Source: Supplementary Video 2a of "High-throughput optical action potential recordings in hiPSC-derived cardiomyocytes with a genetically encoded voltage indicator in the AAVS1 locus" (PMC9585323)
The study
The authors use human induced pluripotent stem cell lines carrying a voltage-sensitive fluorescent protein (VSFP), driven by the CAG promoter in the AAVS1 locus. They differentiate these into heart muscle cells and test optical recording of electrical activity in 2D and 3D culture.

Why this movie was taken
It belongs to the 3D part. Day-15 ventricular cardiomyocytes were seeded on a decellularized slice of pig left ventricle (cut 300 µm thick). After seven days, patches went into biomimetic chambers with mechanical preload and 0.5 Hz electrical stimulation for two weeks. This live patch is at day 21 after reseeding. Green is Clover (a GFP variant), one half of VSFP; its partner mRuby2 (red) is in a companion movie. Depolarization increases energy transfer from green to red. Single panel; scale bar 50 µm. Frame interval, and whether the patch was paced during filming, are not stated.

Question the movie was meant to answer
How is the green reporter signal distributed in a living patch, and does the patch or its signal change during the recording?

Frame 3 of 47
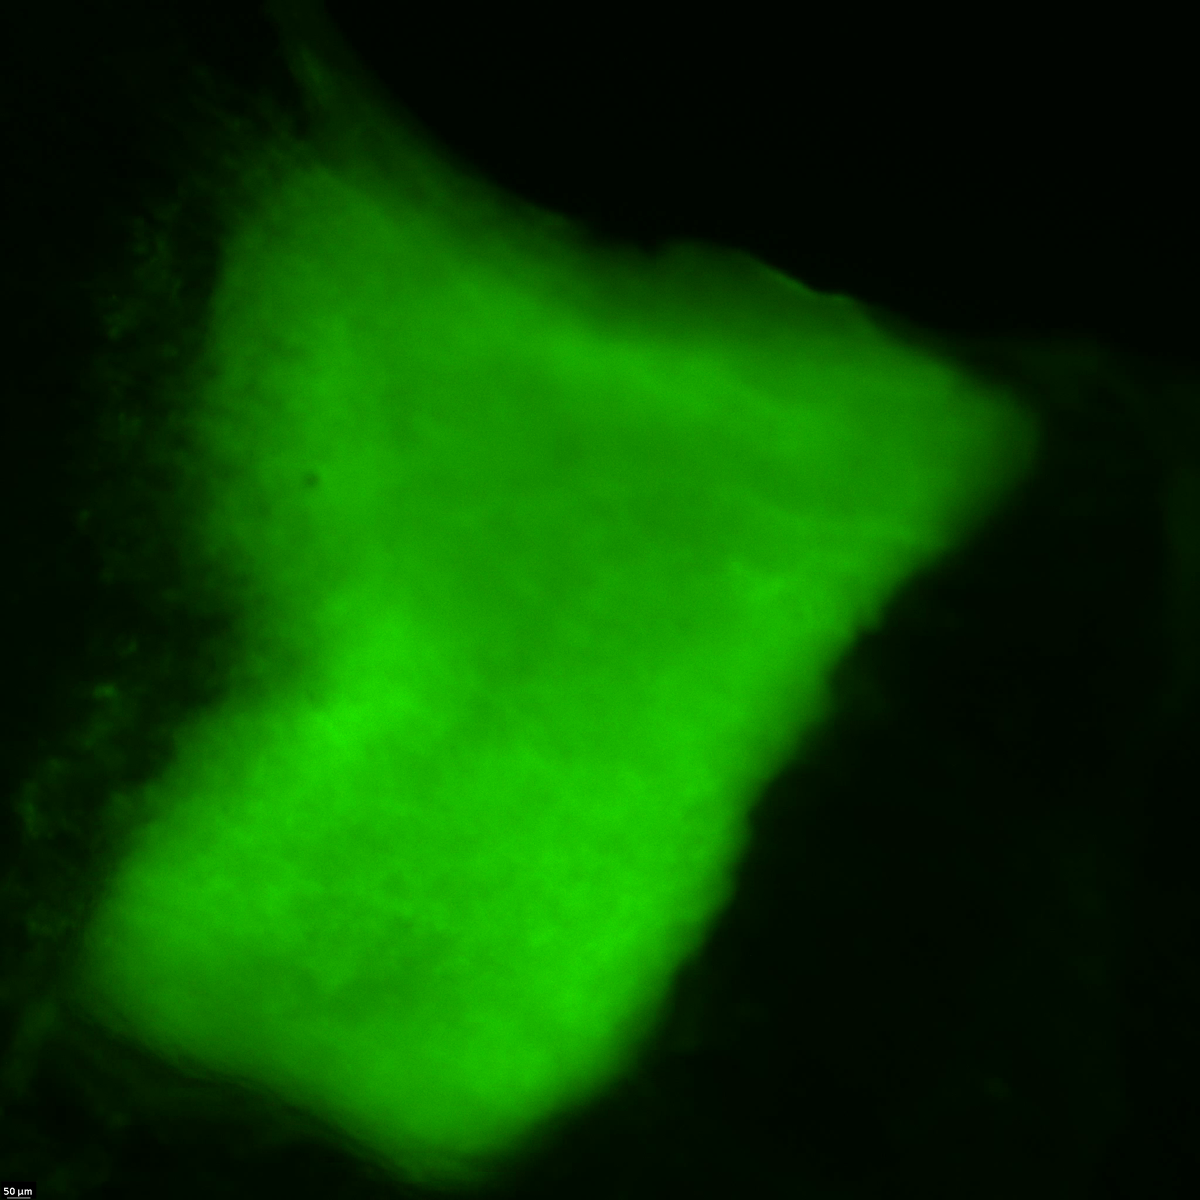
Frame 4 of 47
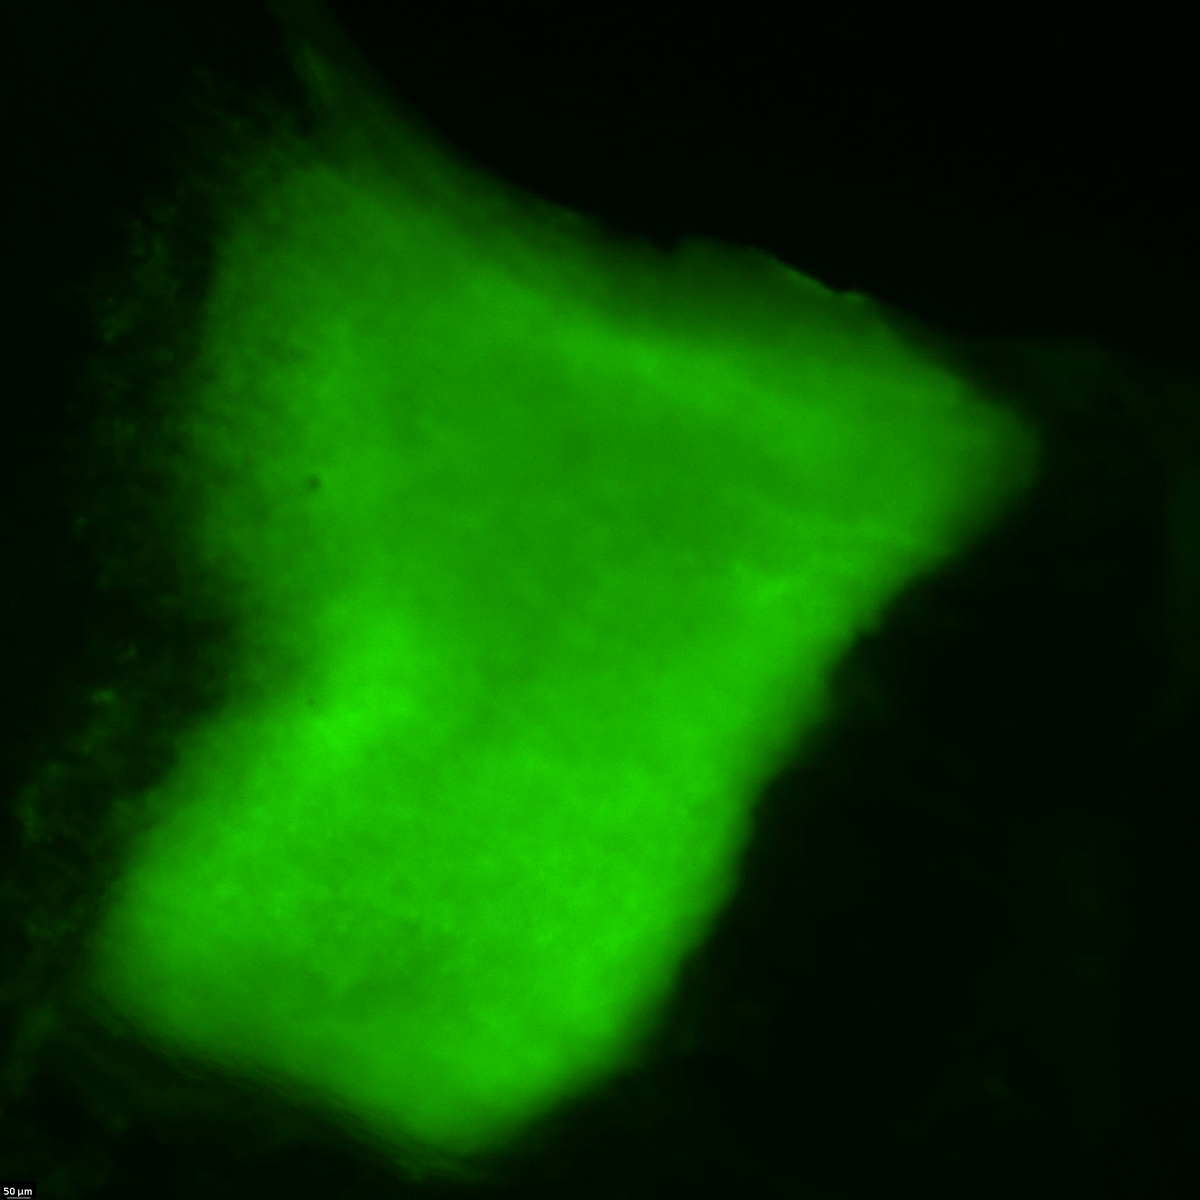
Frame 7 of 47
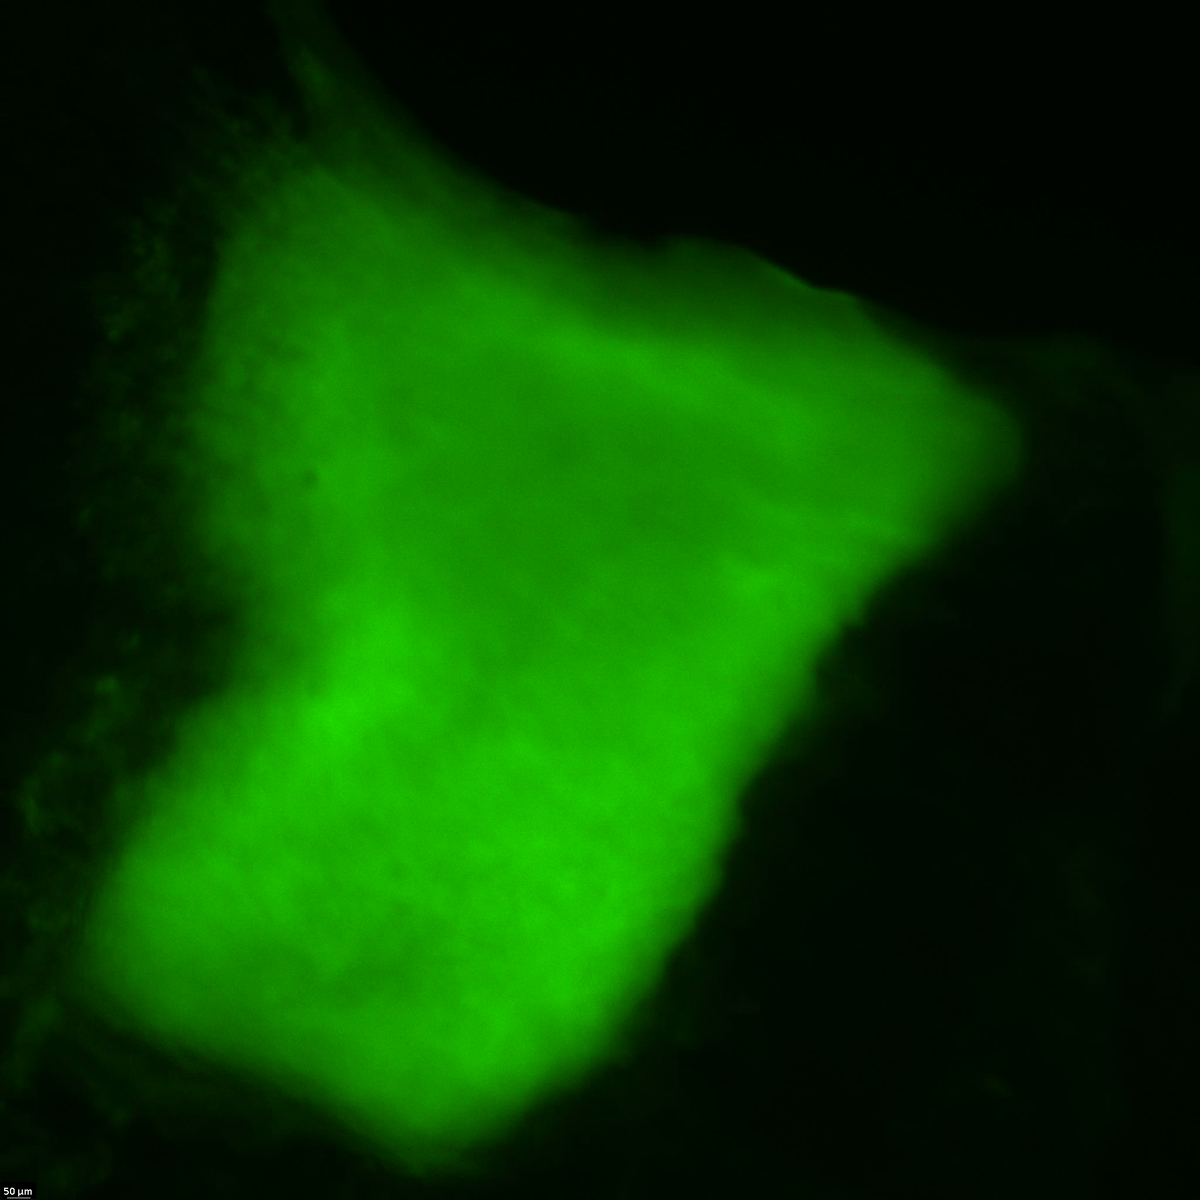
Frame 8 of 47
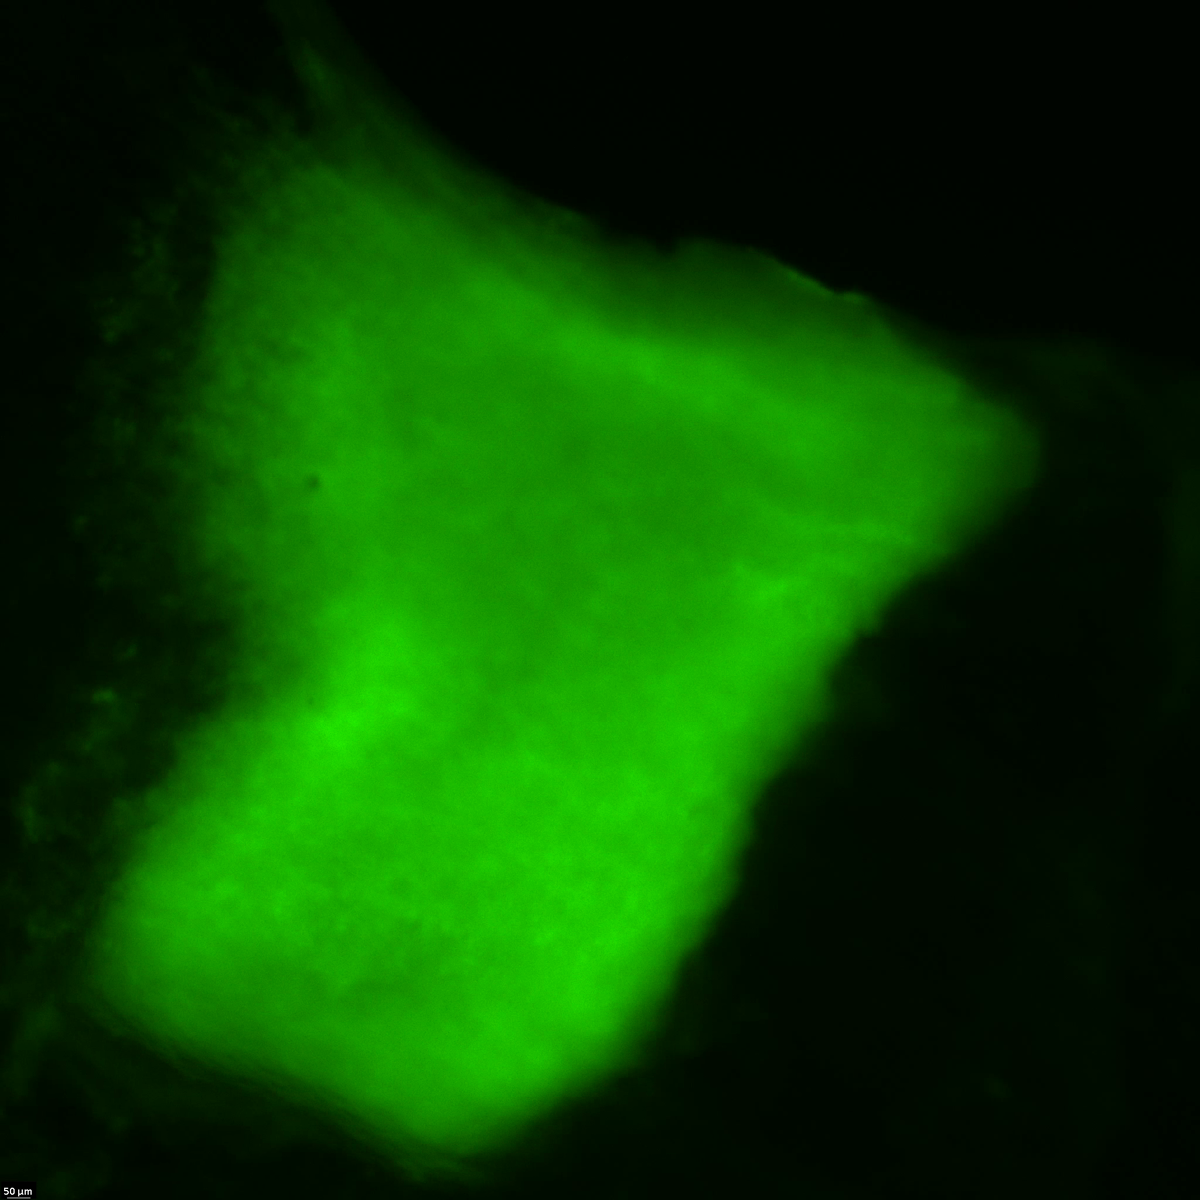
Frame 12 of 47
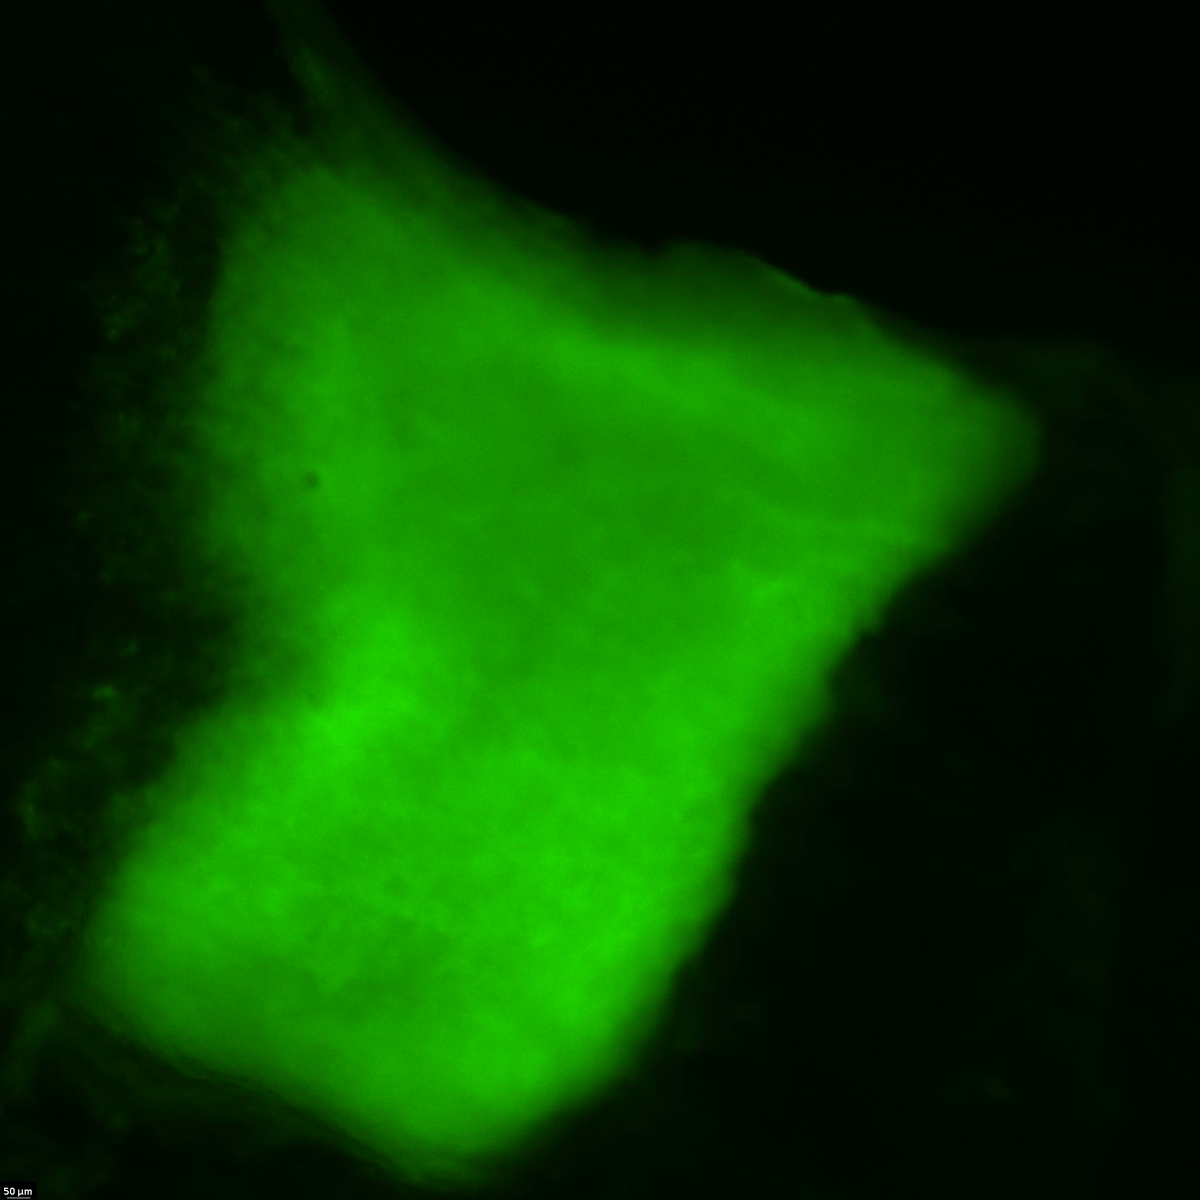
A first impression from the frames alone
One beat clock near 4.62 frames puts almost all excursion shapes in order, so the movie may be a stroboscopic record of a single stereotyped beat. The notes list excursions at frames 3, 7, 12, 16, 21, 26, 30, 35, 40 and 45. Folding these numbers on a period of about 4.62 frames gives the phase order 16, 30, 7, 21, 35, 12, 26, 3, 40, 45. The recorded shapes then run whole-patch shortening (16, 30, 7), combined (21, 35), bulging end (12, 3), weak bulge (40) and slight residue (45). Only 26 is out of order. This makes real alternation between two kinds of beat less necessary: the patch would shorten together, then the end opposite the strand would let go while the margin near the far corner still pulls. The fit is my inference from few points with a tuned period. If pacing at 0.5 Hz was on during filming, the frame interval would be about 0.43 s, but that is unknown.

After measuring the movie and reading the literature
Strange beats are snapshots of one repeating heartbeat
The ten different-looking twitches of this lab-grown heart patch are most likely one and the same beat caught at different moments by a slow camera, because the red companion movie appears to photograph each of the ten beats half a step away from the green one and the two sets fit into a single sequence.

What could not be tested comes first. There are no timestamps, no fast recording and no second patch, so channel alternation and rate are inferences, and cause is untested. The monolayer pair did not help.

In green alone, this heart patch seems to beat in several ways: it shortens as a whole, bulges at its lower end, or hardly moves. The first reader proposed that these are moments of one beat. That survives testing, with corrections.

Ten of ten excursions are real deformations, 1.2-18.5 px against a median of 0.46 px; frames 26 and 45 are weak. Each movie by itself folds into a shape order at about 4.66 frames: green rank correlation 0.88 (p 0.0045), red 0.84 (p 0.013), against shuffles with the period also tuned.

The strongest evidence is the red companion movie. If red was taken half a step after green, 10 of 10 beats were sampled twice in succession; the opposite order works for only 3 of 10. The larger the first displacement, the smaller the second, across all ten beats (rho -1.00; -0.98 with the cruder flow). Interpolation predicts the second displacement field to 1.04 px over eight interior beats, better than 3,000 of 3,000 shuffles. All three green shortenings are followed by a red bulge, and all three clear green bulges are preceded by red shortening. Two beat types are therefore unnecessary.

Corrections: frame 26 is the tail of the beat, beside 45, and one exact clock does not fit. Either each beat strays by up to 0.20 frame from a fixed period, or the period lengthens from about 4.4 to 4.8 frames. Slowing is favoured but not secure: from indices alone p is 0.047. A drifting camera interval would look the same.

In the reconstructed beat the whole patch shortens, then the lower end is expanded while the upper third is still shortened, in 10 of 10 second samples. Shortening appears to start lower down, but only two onset samples show this. Earlier activation, faster relaxation, softer tissue or attachment are all possible. Early strain at the bottom edge differs between channels and is not used.

The source paper uses these movies as illustrations and plots no patch motion; all four figures and the supplements were opened. Sorting frames across beats is established (PMC4263077), and uneven relaxation with possible passive stretch is known in human stem-cell sheets (PMC7511828). What remains is a new case in one patch, and a warning: do not read alternating beats, or frame-by-frame red/green ratios, from these movies.

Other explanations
1. Two real beat types or alternans, about 4%. For: green looks like separate classes. Against: 6 of 6 clear shortening or bulging green beats show the other shape in the neighbouring red frame.
2. Red and green filmed separately but matching by chance, about 12%. For: no timing metadata; resting-position drift gives mixed signs (x +0.74, y -0.55); the monolayer pair gave no supporting interleaving. Against: 10 of 10 adjacent and rank-complementary pairs. Each movie folds separately anyway.
3. Random beat-to-beat timing variation on a constant mean period instead of slowing, about 25%. A jitter up to 0.20 frame is enough. Slowing from frame indices alone is marginal (one-sided p 0.047); the stronger trend (rho 0.83, p 0.005) assumes displacement maps linearly to phase.
4. Drifting camera interval instead of a slowing heart, about 15%; indistinguishable from pixels.
5. Brightness or flow artefact, about 2% for the main result. Raw flow was distorted by green dimming; normalised flow and outlines agree.
6. Paced at 0.5 Hz during filming, about 15%. It would give about 0.43 s per frame. The paper's 3D recording is labelled spontaneous, but this movie is not labelled.

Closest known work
PMC7511828 (opened): nearest biology. Motion vectors at 150 Hz in spontaneously beating human stem-cell heart sheets. Same: regionally uneven relaxation and possible passive stretch of one region. Differs: flat sheet, central fast-relaxing region, fully sampled.
PMC4263077 (opened): nearest method. Same: reorders frames of successive beats to upsample a low-frame-rate movie. Differs: animal hearts, denser sampling, no alternating colour channels.
PMC11666346 (search result only): true alternans in human stem-cell cardiomyocytes, which slow sampling might mimic.
PMC5004193 (search result only): heart tissue on decellularized pig myocardium that beats synchronously.
PMC9585323 (source, opened).
Left as new: the application to this one patch, that is, its single ordered beat and the warning about its two movies.

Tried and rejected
Raw log-intensity flow: made G7, G16, G30 a false separate class because green dims there; replaced. Even after correction, bottom-band divergence differs by channel at similar phase (G16 +4.6%, G7 +5.6%; R2 +1.4%, R11 +1.3%), so early lower-end values are not used.
Shared rest drift as proof of interleaving: inconclusive. Interleaving in the monolayer pair: inconclusive.
Strict constant period: not exact. Slowing: only moderately supported.
Tissue-following brightness: green -3.5 to -4.0% in shortening frames, -2.0 to -2.2% in 21/35, -0.2 to -1.1% later; red +0.2 to +1.2% in first samples and about -0.45% in R7, R16, R30. Direction fits VSFP, but motion and focus remain and the channels appear not simultaneous, so no voltage claim.
Seconds: about 0.75 s per frame if the ratio-trace period of about 3.5 s applies; a guess.

